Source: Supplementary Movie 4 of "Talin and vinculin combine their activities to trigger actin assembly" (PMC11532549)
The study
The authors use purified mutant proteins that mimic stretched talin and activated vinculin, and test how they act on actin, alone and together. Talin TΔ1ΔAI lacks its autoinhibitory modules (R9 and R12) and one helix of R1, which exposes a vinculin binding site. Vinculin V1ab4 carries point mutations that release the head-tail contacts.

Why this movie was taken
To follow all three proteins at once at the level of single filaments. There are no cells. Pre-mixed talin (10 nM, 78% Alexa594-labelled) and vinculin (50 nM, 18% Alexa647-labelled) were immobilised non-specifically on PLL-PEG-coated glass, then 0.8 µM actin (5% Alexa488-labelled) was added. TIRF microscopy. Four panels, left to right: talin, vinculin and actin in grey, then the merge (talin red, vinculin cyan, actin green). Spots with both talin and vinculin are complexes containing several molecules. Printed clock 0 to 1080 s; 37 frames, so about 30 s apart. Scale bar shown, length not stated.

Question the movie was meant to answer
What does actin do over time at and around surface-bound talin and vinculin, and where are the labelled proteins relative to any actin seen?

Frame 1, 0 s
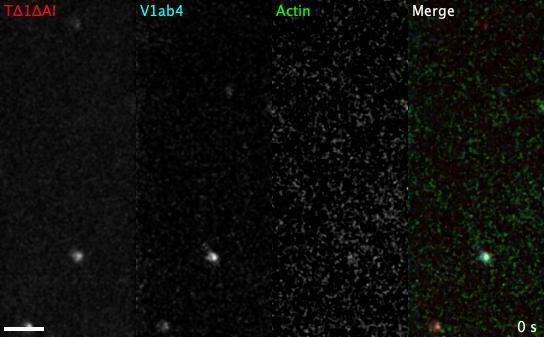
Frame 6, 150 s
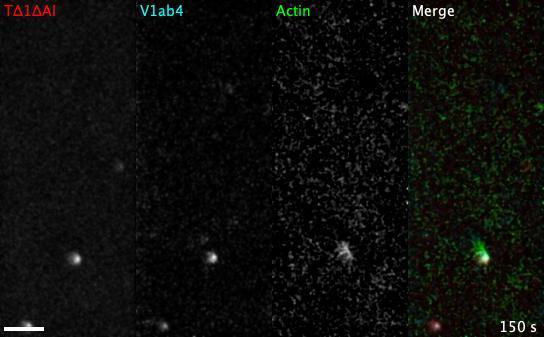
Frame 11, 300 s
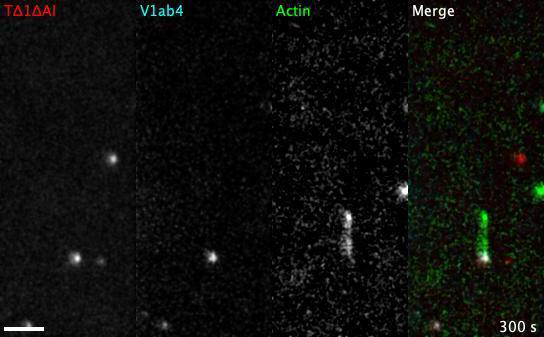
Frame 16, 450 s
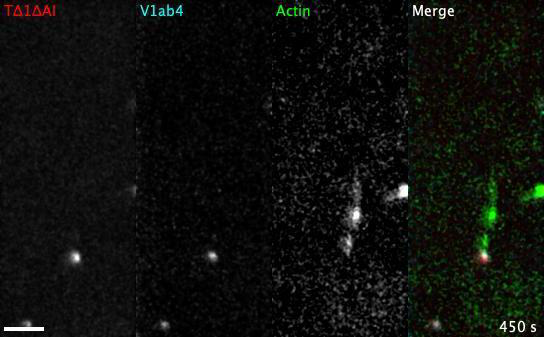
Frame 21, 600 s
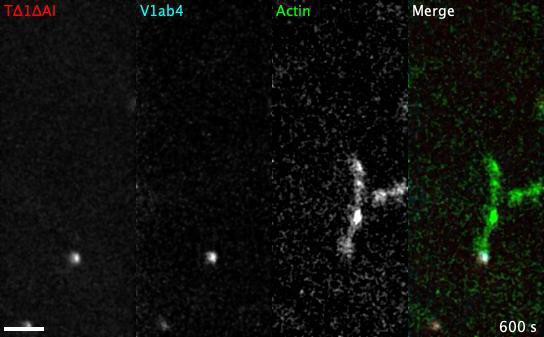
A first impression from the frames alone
Actin sits on the complex for about two minutes before a tuft appears suddenly. Seen: a weak actin spot coincides with the complex from 0 s and stays weak to 120 s. A broad tuft projects from it by 150 s, with slow early extension to 240 s, and no long filament is seen arriving. Inference: the lag fits clustered actin-binding sites slowly assembling a stable seed. Alternatives are capture of a very short filament between frames, a filament dropping into the evanescent field, or weak signal bleed-through producing the early actin spot.

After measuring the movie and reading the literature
Actin waits on talin-vinculin complex before filament grows
In one filmed event, weak actin signal sits on a surface-bound talin-vinculin cluster for at least about 90 to 120 seconds before a filament is seen growing from it, a delay that the source paper already reports, times in 18 events and explains as a new filament that is capped at first and released later.

A talin-vinculin cluster on glass carries actin before a filament is visible. In Movie 4 this is one event. In all five early frames the actin signal at the complex exceeds every off-complex position, and in their average it is the brightest point of the panel. Talin light is unlikely to be the source: a talin-only spot as bright as the complex gives none in two of two clean frames, nor does a talin-vinculin spot in Movie 5 over 60 frames. Vinculin leakage in Movie 4 has no clean control.

Parts of the observation do not hold. Actin is present at 0 s, so the lag is a minimum. A sudden tuft is not needed: steady growth from about 90 s fits better than growth with a step. That test is weak, however: it misses most steps under about 12 px and finds nearly all at 20 px, so a short filament landing between frames is not excluded. Slow early extension is not supported either; its confidence interval includes the later rate. The tuft is no broader than the later filament.

The cause of the wait is untested here. Movie 4 cannot tell flat from rising actin (slope interval spans zero, point estimate positive). Movie 5, again one event, is more informative: actin rises at 300 s, stays flat for 17 frames, then rises as growth starts. A flat wait favours a capped nucleus over gradual seed building. Yet at that onset light rises faster than visible extent and the complex moves about 7 px, which also fits a landing or tilt into the illuminated layer. In Movie 6 little actin precedes the captured filament, although it creeps up slightly. Movie 7 starts too late to test.

The paper already reports this. It describes the delay, measures a half-time of 147 s in 18 events, compares it with barbed-end pauses of about 120 s, and concludes that filaments are nucleated capped and then released. Fig. 4A is this movie's kymograph, with faint early spots; Fig. 4B marks the delay in Movie 5. I take capping as most likely, at about 60%, resting mainly on the authors' counts.

A loose end: the authors estimated about 10 subunits in the waiting spot of Fig. 4B, whereas relative light suggests far more, and in Movie 5 actin arrives with extra talin. Contrast-stretched movies and one recruitment cannot settle that. The core finding is real and already published.

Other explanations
1. Capture of a short filament or oligomer, before 0 s or between frames, ~20%. For: arrival unseen in Movie 4; jumps below ~20 px are undetectable; the spot's light equals several px of filament; Movie 6 shows capture by such a complex; in Movie 5 actin comes with extra talin. Against: actin was already on the complex in 5 of 5 frames before growth; no landing seen at 120-150 s.
2. Slow assembly of a seed (first reader), ~13%. For: the Movie 4 spot slope is positive, though its CI spans zero. Against: flat plateau in Movie 5 (1 of 1); delay similar to uncapping times. A rearrangement at constant actin content is not excluded.
3. Filament dropping into the evanescent field, ~4%. For: intensity rises faster than extent at the Movie 5 onset. Against: prior signal on the complex in both events.
4. Bleed-through as the source of the early spot, ~3%. Against: talin-only spot, 2 of 2 clean frames; a talin-vinculin spot in Movie 5 gives -17 +/- 67 over 60 frames. Vinculin falls ~35% by the end of Movie 4 while actin at the complex does not (4709 to 5409), though the filament confounds this. Not tested with single dyes.

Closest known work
PMC11532549 (source, opened): the same event and the delay, measured; nothing of the main finding is left as new.
PMC7384861 (passages read): talin 2 and deregulated vinculin with actin in TIRF; bundling and binding, and no recruitment-then-growth delay in the passages read.
PMC3934834 (passages read): Spire caps barbed ends, recruits Formin 2, is released and fast growth follows; similar cap-then-release logic, different proteins.
PMC12674126 (abstract only): villin capping a trimeric actin nucleus.
PMC3635976 (abstract only): simulations of vinculin binding and capping actin.

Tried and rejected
Fixed aperture in Movie 5 suggested talin, vinculin and actin all jump at frame 28; tracking left only actin jumping. Actin sampled at the talin centroid gave weak values in some frames (z 2.3 at 30 s) because the actin lies ~2 px off; a small search window applied equally to the null fixed this. My earlier claim that a step-free fit shows smooth onset was weakened by the injection test. 'Slow early extension' dropped, since its CI includes the later rate. Fiduciary auto-search stopped at its window edge, so I read the position from frames. Length at frames 34 and 37 fails and was not used.

